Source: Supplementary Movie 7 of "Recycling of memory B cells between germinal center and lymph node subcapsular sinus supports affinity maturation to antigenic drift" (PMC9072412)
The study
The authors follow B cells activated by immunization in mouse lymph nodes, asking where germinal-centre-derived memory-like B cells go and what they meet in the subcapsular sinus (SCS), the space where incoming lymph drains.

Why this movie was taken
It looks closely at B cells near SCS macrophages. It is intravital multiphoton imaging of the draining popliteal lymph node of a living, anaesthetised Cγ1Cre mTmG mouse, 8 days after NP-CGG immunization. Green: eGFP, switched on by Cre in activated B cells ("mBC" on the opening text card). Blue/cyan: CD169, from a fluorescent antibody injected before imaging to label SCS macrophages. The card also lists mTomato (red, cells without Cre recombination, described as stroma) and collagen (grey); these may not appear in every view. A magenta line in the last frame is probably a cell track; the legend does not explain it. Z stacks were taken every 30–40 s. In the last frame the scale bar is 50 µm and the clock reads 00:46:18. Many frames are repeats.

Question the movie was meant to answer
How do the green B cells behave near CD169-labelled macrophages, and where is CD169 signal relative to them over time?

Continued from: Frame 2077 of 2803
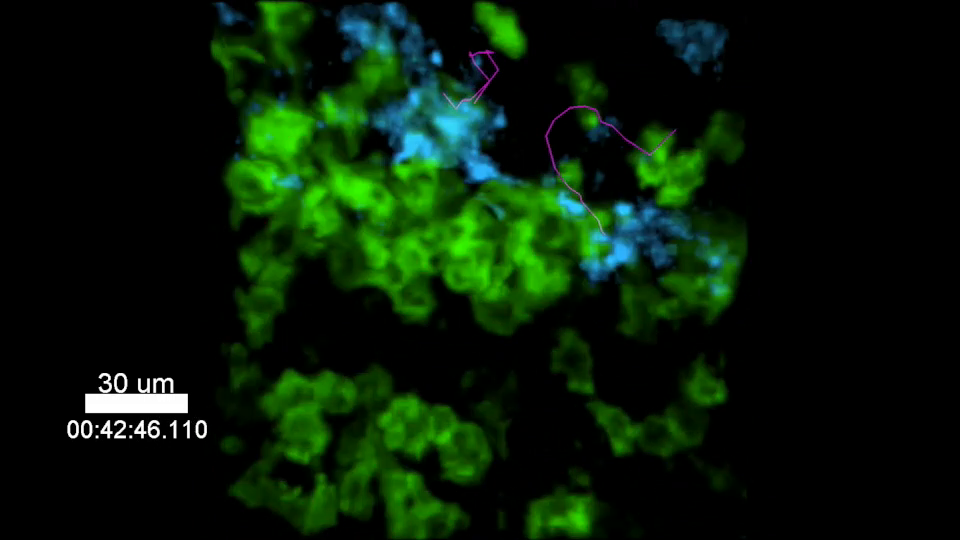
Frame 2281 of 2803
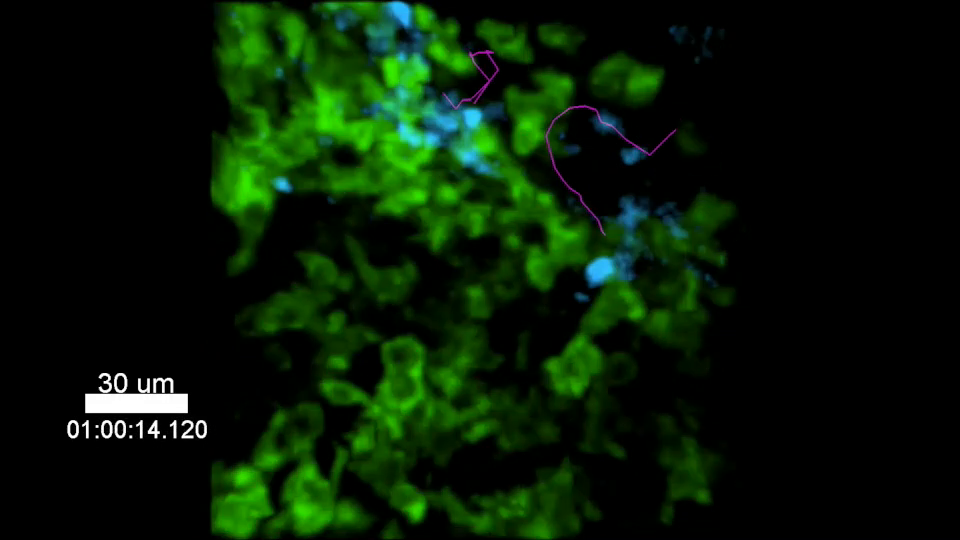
An activated B cell makes a local circuit beside the macrophages with CD169-bearing material alongside it throughout. At 00:48:20 its marker is at the macrophage mass. It reaches the outer bend of the folded path by 00:49:32, where the authors' arrow marks a bright CD169 piece between it and the mass. The piece then goes round the bend with the cell in successive stacks to 00:53 and comes back with it, until both rejoin the mass near 00:55–00:57, where the piece can no longer be separated. The return covers roughly 27 µm in 3.5 minutes. A piece that leaves, turns and returns with the cell supports captured membrane on a locally scanning cell, though its first attachment and any antigen remain unshown.

The B-cell band beneath the macrophages is intact at 00:47:43 and gone in the next stack at 00:48:20, when eGFP-positive cells, some elongated, suddenly fill the strip toward the germinal centre. The clock interval also changes there, so recording probably paused or was refocused, and this is not evidence that the band dispersed within half a minute.

The neighbouring macrophage patch thins while a compact CD169 body at its edge stays anchored for about 12 minutes, probably a retracting process or fragment.

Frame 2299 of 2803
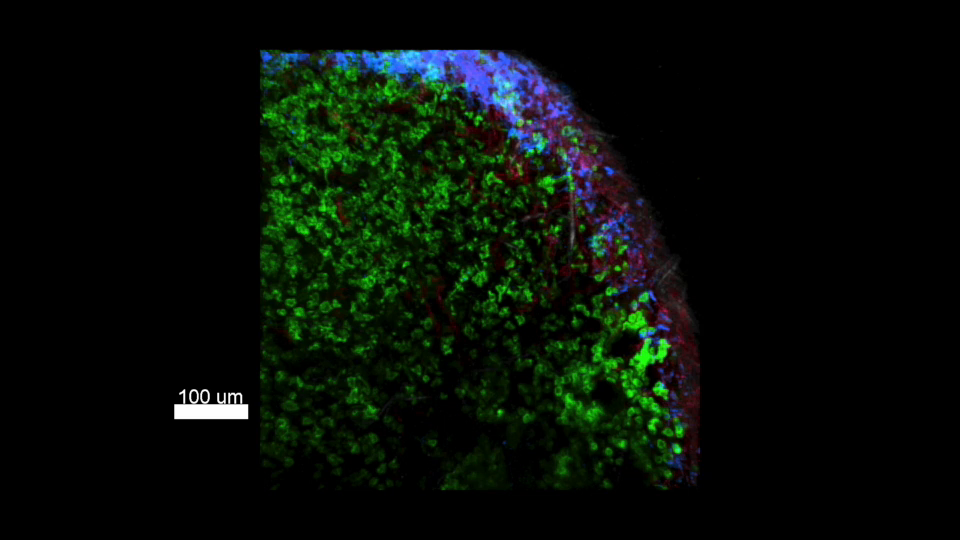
Activated B cells fill the node's interior and reach its rim, where the macrophage barrier is uneven. This is a new wide view in which nothing has yet moved, so the differences are spatial. CD169-positive macrophages form a nearly continuous layer, roughly 40–70 µm deep, along one stretch, then break into clusters and single spots around the curve beneath the mTomato- and collagen-rich outer tissue. B cells near the sparse end could therefore meet fewer macrophages, though uneven antibody delivery or an oblique optical cut could also thin the layer.

Near that end, eGFP-positive cells look larger and brighter, and several pack around dark gaps, possibly sinus or vessel lumens. Plasmablasts or activated blasts are possible, but shallower depth could brighten them too. Short mTomato segments in the interior are probably vessels or stroma.

Unlike the earlier wide view, no clear sparse strip separates the interior B cells from the rim, so that gap is not a constant feature of the tissue.

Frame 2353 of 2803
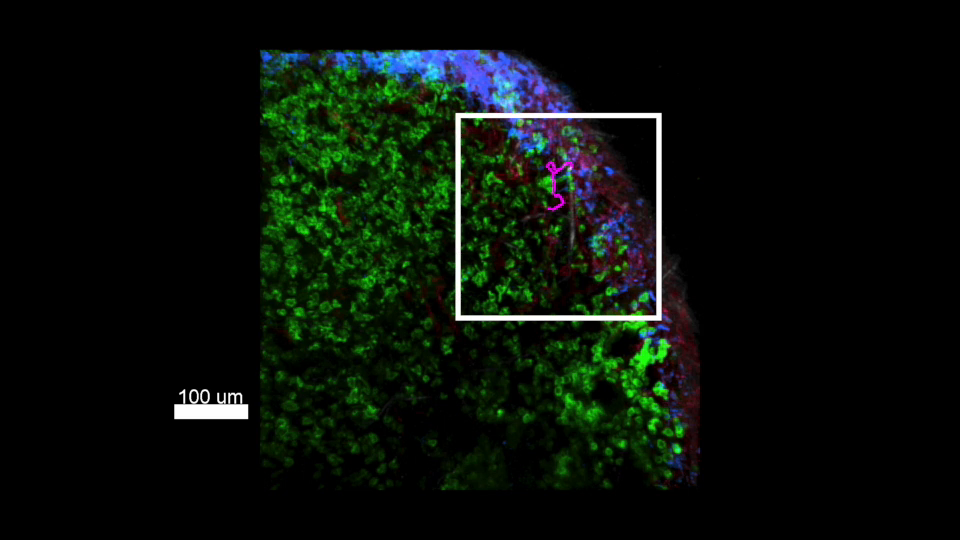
The tissue itself has not advanced: every B cell and macrophage keeps its place, so this stillness says nothing about arrest or lasting contact. What is new is one path, probably that of an activated B cell, in the transition zone where the continuous CD169 layer breaks into scattered cells.

The path runs roughly 140 µm but ends only about 65 µm from its other end. It links the rim, beside small CD169-positive pieces and a collagen fibre, to the eGFP-rich interior margin, with a tight loop near the outer end, a straighter run and a final hook. Such a shape fits a crawling cell that alternates local scanning with directed movement, though direction and timing are not yet shown.

Because anchored macrophages are sparse along most of this route, CD169 signal that travelled with the cell here would be harder to explain as overlap in depth. The loose CD169 pieces near the outer end are still possible sources of confusion.

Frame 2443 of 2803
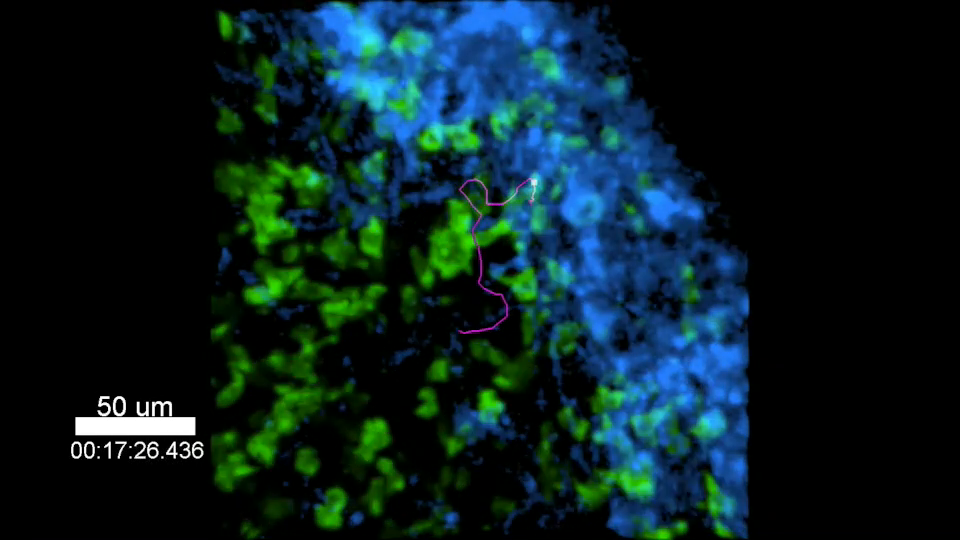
An activated B cell begins its journey inside the macrophage layer and at first barely advances. Its marker is at the rim end of the path by 13:13 and has moved only about 9 µm by 17:26, roughly 2 µm/min, well below the 7–8 µm/min of the earlier arcing cell. That fits adhesion, local scanning or crowding by macrophages. The rest of the path leads toward the germinal-centre side, so its direction is now established, though that migration has not yet occurred.

I called macrophages sparse along most of this route; this enlarged view shows dense CD169 around its outer part, so overlap in depth remains a concern there. Mixed eGFP and CD169 signal near the marker cannot yet be read as captured membrane.

Beside the path's inner stretch, an eGFP-positive cluster stays put and bridges toward the macrophages, probably through an elongated B cell. A branched CD169 body deeper in is anchored but shrinks, and the layer's inner edge grows patchier, through process retraction or focal drift.

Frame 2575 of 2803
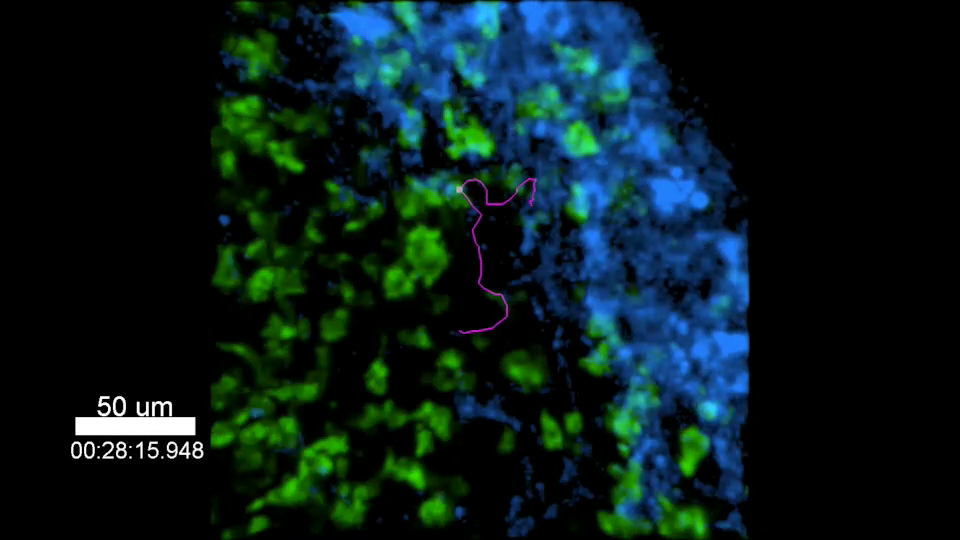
The tracked B cell leaves the dense macrophage layer for its inner margin, apparently carrying CD169-bearing material. It advances in a stop-and-go pattern, about 44 µm in 11 minutes: near 6 µm/min after 20:26, under 2 µm/min around 22–23 minutes, then about 6 µm/min around the loop. Such pauses fit a crawling cell that turns, probes or briefly adheres.

At 20:26, where the authors' arrow points, a bright patch of mixed eGFP and CD169 signal sits against the marker and stays there to about 22:15. It is lost around 24:00–24:40, then a bright patch is beside the marker again in every stack from 25:15 to 28:15. It lies ahead of the cell or to its side rather than clearly behind, so trailing membrane is less certain here than in the earlier cells, but the repeated co-movement is more likely captured material than chance overlap. Macrophage processes remain close, so continuity is unproven; pickup and antigen remain unseen.

The eGFP-positive cluster I called stationary loosens and rounds up, and its bridge to the macrophages disappears, leaving a gap along the path ahead. B cells may have dispersed, though focal drift could contribute. The deeper CD169 body remains anchored.

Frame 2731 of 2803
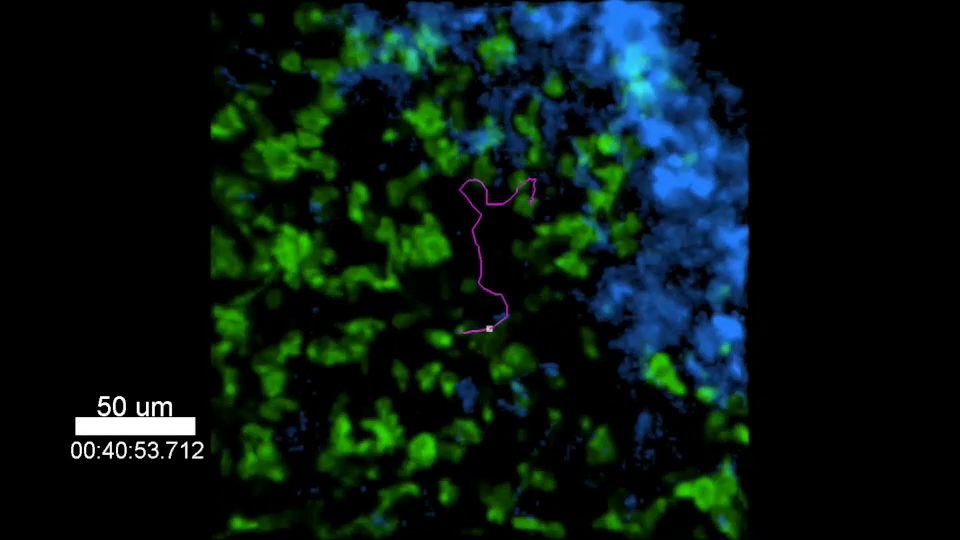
The tracked B cell now leaves the macrophage layer for the germinal-centre side and at first takes CD169-bearing material with it. It covers about 70 µm in under 13 minutes, averaging near 6 µm/min, with a pause around 33 minutes followed by a faster run, which fits crawling once it is free of macrophage contact.

A patch of mixed CD169 and eGFP signal lies about 5–6 µm from the marker at 29:28 and 30:04, where the authors' arrow points, and keeps close to it until about 33:05, crossing a gap with few anchored processes. This makes chance overlap unlikely and supports carried macrophage membrane. The patch then fades, and from about 34 minutes only weak traces remain near the cell, through loss, uptake or movement out of focus.

The bright CD169 spot beside the marker from 38:29 to 40:53 is a different piece. At 33:41 it lies some 50 µm away, nearer the germinal-centre end of the route, and it drifts steadily until the cell's path crosses close to it. Its own carrier is unclear, so loose or separately carried CD169 can meet a B cell by chance here.

Behind the cell, the layer's inner edge recedes and other B cells fill that space. Macrophages may be retracting, but the sinus-side boundary shifts too, suggesting focal drift.

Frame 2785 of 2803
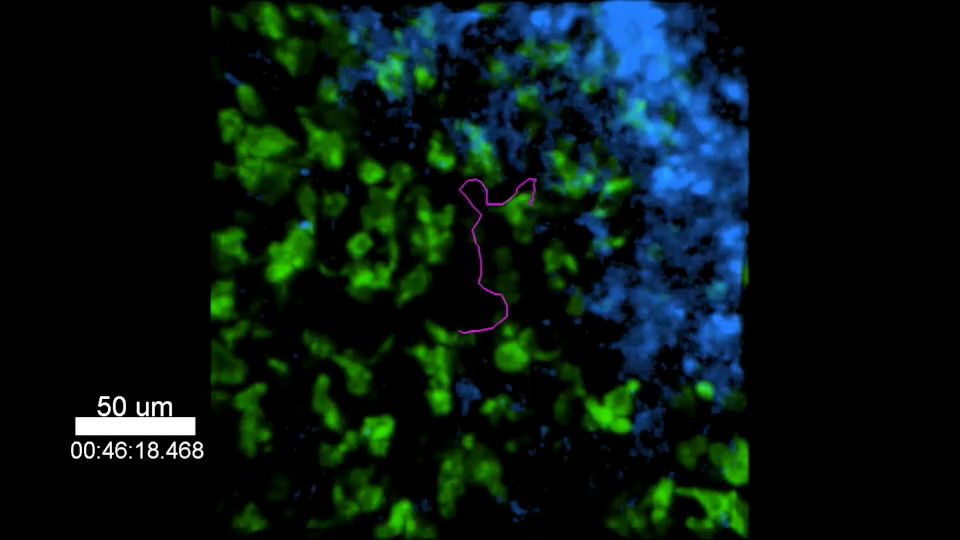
The tracked B cell finishes its exit on the germinal-centre side, and the CD169 spot that had come close to its path goes its own way. The marker covers about 12–13 µm by 43:18, slowing from roughly 8 to 3 µm/min, while the gap to the spot widens from about 6 to 13 µm. The spot then turns off the path toward a rounded, nearly stationary eGFP-positive cell, where two small specks lie at 44:30 before they fade. Because this piece approached from another direction and leaves independently, it was probably never this cell's cargo; another cell may carry it, or it may be a drifting fragment. No clear CD169 patch marks the tracked cell when its track ends.

Farther inside, another CD169 spot shifts and stays against an eGFP-positive cluster from 43:18 to 46:18, so a second B cell may carry membrane. B cells around it keep rearranging while the deeper macrophage body remains anchored. Across the movie, repeated co-movement, and pieces seen leaving macrophages in the sinus-floor field, support transfer of CD169-bearing material, but antigen acquisition is never directly shown.

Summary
Activated B cells crawl through and around a largely anchored network of CD169-positive macrophages at the lymph node's rim, often with CD169-bearing material at their rear. In other work, these macrophages display lymph-borne antigen to B cells (PMC3365896). The movie joins three recordings; the first is shown as three fields of one node. Within that node, B cells meander at about 4 µm/min, one with CD169 on its drawn-out tail (00:31–00:35). In the sinus, one crawls from the open zone into the network, already carrying CD169 (00:59–01:13). At the sinus floor, a CD169 bead comes off a macrophage beside a B cell (3–10 min), and later another cell pulls a piece from a macrophage mass and carries it more than 100 µm (01:02–01:16). In the second recording, B cells return to the macrophage layer (2–12 min) or make a local circuit (00:48–00:57). In the third, a B cell barely advances within the layer (13–17 min), leaves stop-and-go with CD169 beside it, then migrates to the germinal-centre side by 43 min, its patch fading after about 33 min.

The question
The movie answers much of it. eGFP-positive B cells move actively near macrophages, alternating local scanning with directed travel in both directions. CD169 is mainly on anchored macrophages, but small pieces repeatedly accompany tracked B cells, best seen at frames 291–351, 696–771, 1396–1531 and 2131–2231. Material is seen leaving macrophages at frames 941–951 and 1396–1441, so capture of macrophage membrane is well supported, although which cell pulls is not always clear. One case is weaker: the spot near the last cell from frame 2706 is a different piece that came from elsewhere. Unlabelled carriers and fragments remain possible for some pieces. With no antigen label, the card's statement that mBCs acquire antigen (frame 1) is not tested by this movie.

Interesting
B cells travel inward as well as outward: one re-enters the network from the open zone (frames 691–826) and another reaches the germinal-centre side (2596–2756). Returning cells could bring material to the follicle, but re-entry into a germinal centre is not shown. Photoconverting sinus B cells and locating them hours later would test it.

A second CD169 piece is drawn from a macrophage on a strand that persists for minutes and then seems to snap (1456–1511). That suggests macrophage membrane is removed by sustained pulling; I am moderately sure, since its puller is not clearly labelled. In other work, lymph-node macrophages fragment during tissue preparation and nearby lymphocytes acquire the CD169-positive blebs (PMC3365896), so fragility may help. A genetic macrophage membrane reporter, imaged faster with labelled antigen, would distinguish pulling from shedding.

The last tracked B cell moves at about 2 µm/min among macrophages and about 6 µm/min beyond them. Adhesion or antigen engagement could slow it, as could crowding; confidence is low from one cell. Comparing many tracks with integrin blockade, or with B cells of unrelated specificity, would separate these.

